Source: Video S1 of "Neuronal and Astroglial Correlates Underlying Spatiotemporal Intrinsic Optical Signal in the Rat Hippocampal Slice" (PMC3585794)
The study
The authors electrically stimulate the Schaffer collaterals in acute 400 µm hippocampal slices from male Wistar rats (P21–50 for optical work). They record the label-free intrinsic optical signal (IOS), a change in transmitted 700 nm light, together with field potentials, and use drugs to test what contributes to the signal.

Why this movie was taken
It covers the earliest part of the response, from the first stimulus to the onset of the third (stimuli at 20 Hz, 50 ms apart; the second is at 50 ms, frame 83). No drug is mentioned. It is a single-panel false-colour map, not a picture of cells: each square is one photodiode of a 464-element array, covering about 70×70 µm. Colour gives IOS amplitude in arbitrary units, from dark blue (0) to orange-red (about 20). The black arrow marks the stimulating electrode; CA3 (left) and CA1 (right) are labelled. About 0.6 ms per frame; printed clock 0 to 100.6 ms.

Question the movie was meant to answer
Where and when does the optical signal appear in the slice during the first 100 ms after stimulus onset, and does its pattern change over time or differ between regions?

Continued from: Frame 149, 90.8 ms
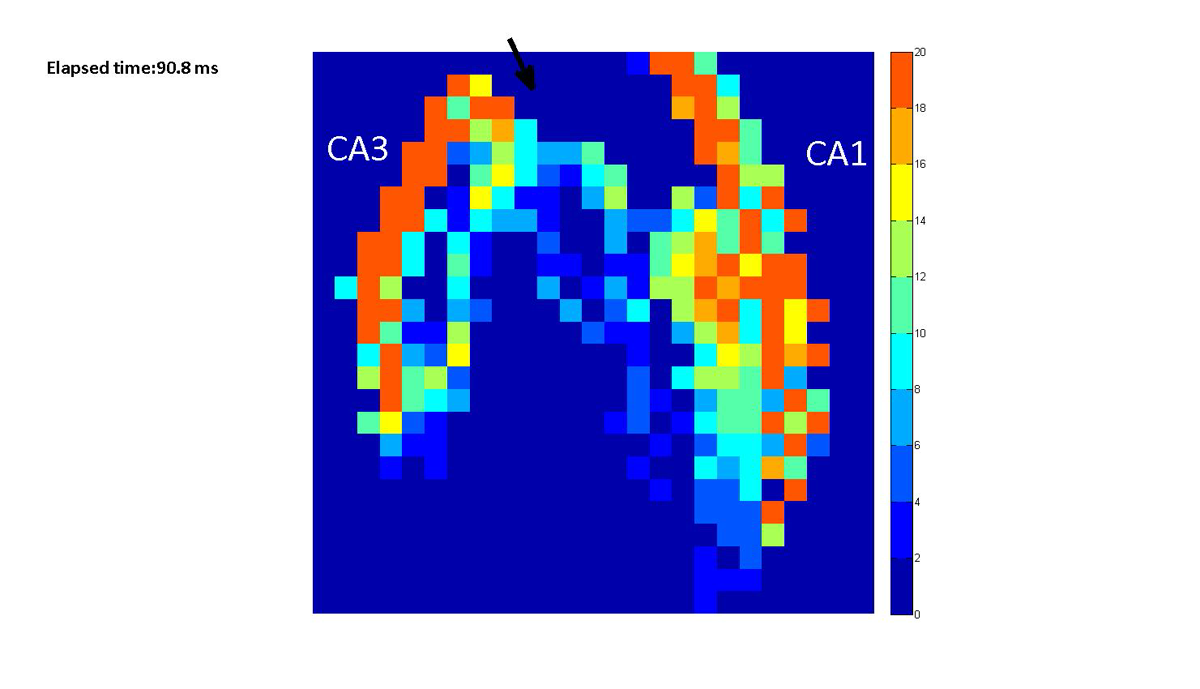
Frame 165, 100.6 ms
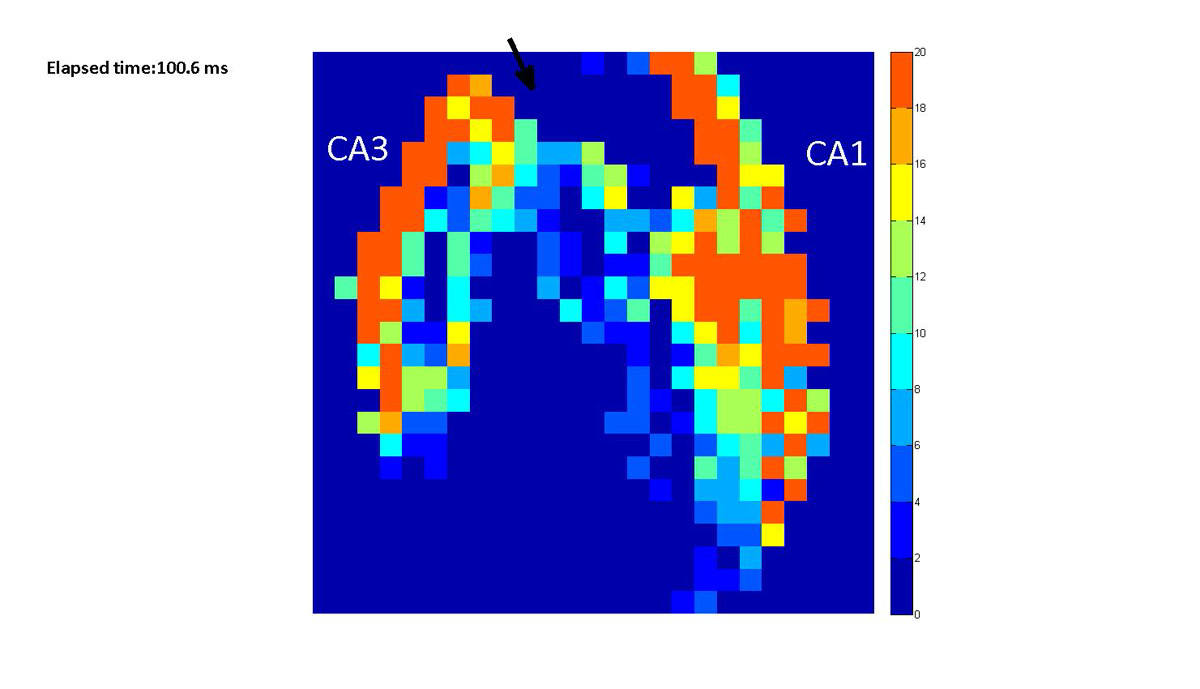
The slice reaches the third pulse still adding to its response, with no sign of recovery. That pulse is only about 0.6 ms old, so it should have added nothing itself; what is seen should reflect the first two, apart from any smoothing of the traces.

The clearest gain is in inner CA1. Tissue about 0.7–0.9 mm from the electrode enters the top step site by site from about 90 ms, forming a nearly solid patch joined to the outer band. One inner-edge site passes 16 near 91 ms and 18 near 99 ms, so swelling probably continues across this dendritic zone. CA3's inner strip reaches 16–18, while its outer band is largely off scale. Tissue between the regions and distal CA1 strengthen slowly, with only a few weak sites joining.

Over 100 ms, the signal crosses its first step within 6–9 ms in both regions and grows in place, CA1 leading. Strong and weak sites follow one smoothly accelerating curve, so inner CA1 fills in late mainly because it is weaker, not because a wave arrives. Two pulses leave no separable steps, so slow accumulation fits. In similar slices, blocking ionotropic glutamate receptors removes most of the full-train signal (PMC4455916), but this run does not test how much of its first 100 ms is synaptic.

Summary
Schaffer collaterals carry spikes from CA3 pyramidal cells to glutamate synapses on CA1 dendrites. Stimulating them should drive ion and water movements that slightly swell axons, terminals, dendrites, cell bodies and glia, changing how much light the slice transmits. The movie shows only the optical change; swelling is the likely cause, not an observed one.

The slice reads at baseline at 0 ms. CA1 sites 0.7–1.1 mm from the electrode cross the first step at 6.1 ms, and CA3 at 8.6 ms. Both regions then climb at a smoothly increasing rate, and no detector falls back. The leading CA1 sites reach 6–8 by 19.63 ms, 16–18 by 47.85 ms and the top step near 53 ms; CA3 first reaches it near 64 ms. The second pulse at 50 ms adds no separate step. Inner CA1 tissue reaches the top step from about 82 ms, while weaker sites partly link the regions. Neither region recovers by 100.6 ms. The paper's longer movie, whose pattern matches this one closely, shows that this is only about 5% of a response that peaks near 1.3 s and is almost gone by 7 s.

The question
The movie answers this partly. Where is fairly clear: separate CA1 and CA3 bands, visible by 12.88 and 19.63 ms, not a wave from the electrode. The thin outer arcs are probably the pyramidal cell layers and the inner CA1 zone stratum radiatum, matching the order reported in similar slices (PMC4455916). When is less certain. The 6–9 ms values are threshold crossings; all sites share one curve that points back almost to the first pulse, and trace smoothing may have spread it earlier. The regions differ mainly in strength, CA1 crossing each step first (52.15 and 77.91 ms). Within 100 ms the pattern strengthens in place (77.91 and 100.6 ms). The later rise and recovery make steady drift unlikely, and blocking ionotropic glutamate receptors removes most of the full-train signal in similar slices, but this run cannot identify the responsible cells.

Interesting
1. The second pulse leaves no visible kink: growth quickens smoothly from before 50 ms to after it. A repeat of the early rise added to the existing trend should have stood out. Trace smoothing may have erased it, or slow water entry may blur each pulse. The same laboratory reports that one stimulus alone evokes no such signal, so even the pre-50 ms rise needs care. Confidence is high for the missing kink, low for the cause. Compare single-pulse and paired-pulse trials using unsmoothed traces.

2. All sites follow one time course for 100 ms, but not afterwards. In the longer movie, inner CA1 is about a third as strong as the leading outer sites at 60 ms, equals them near 0.5 s and exceeds them by about 20% at 1.1 s. The dendritic layer may swell longer, or astrocytes there may add a slow part: blocking their glutamate uptake roughly halves the full CA1 signal (PMC4455916). Confidence is high for the crossover, low for the cause. Repeat with that block and compare the layers over time.

3. Some neighbouring CA1 detectors, about 70 µm apart, differ by more than 10 units. In the longer movie, the weaker of such pairs rises from about a fifth of its neighbour at 120 ms to 85% at 1.1 s, so fixed optical gain cannot be the whole reason. Fast and slow components may be distributed differently, or ions and water may even out. Confidence is moderate. Shift the slice by one detector, then register it to stained layers. The dark spot at the electrode tip is less telling: tissue about 0.12 mm away reaches 10–12, and the laboratory excluded detectors within 0.1 mm in a later study because of movement artefact.

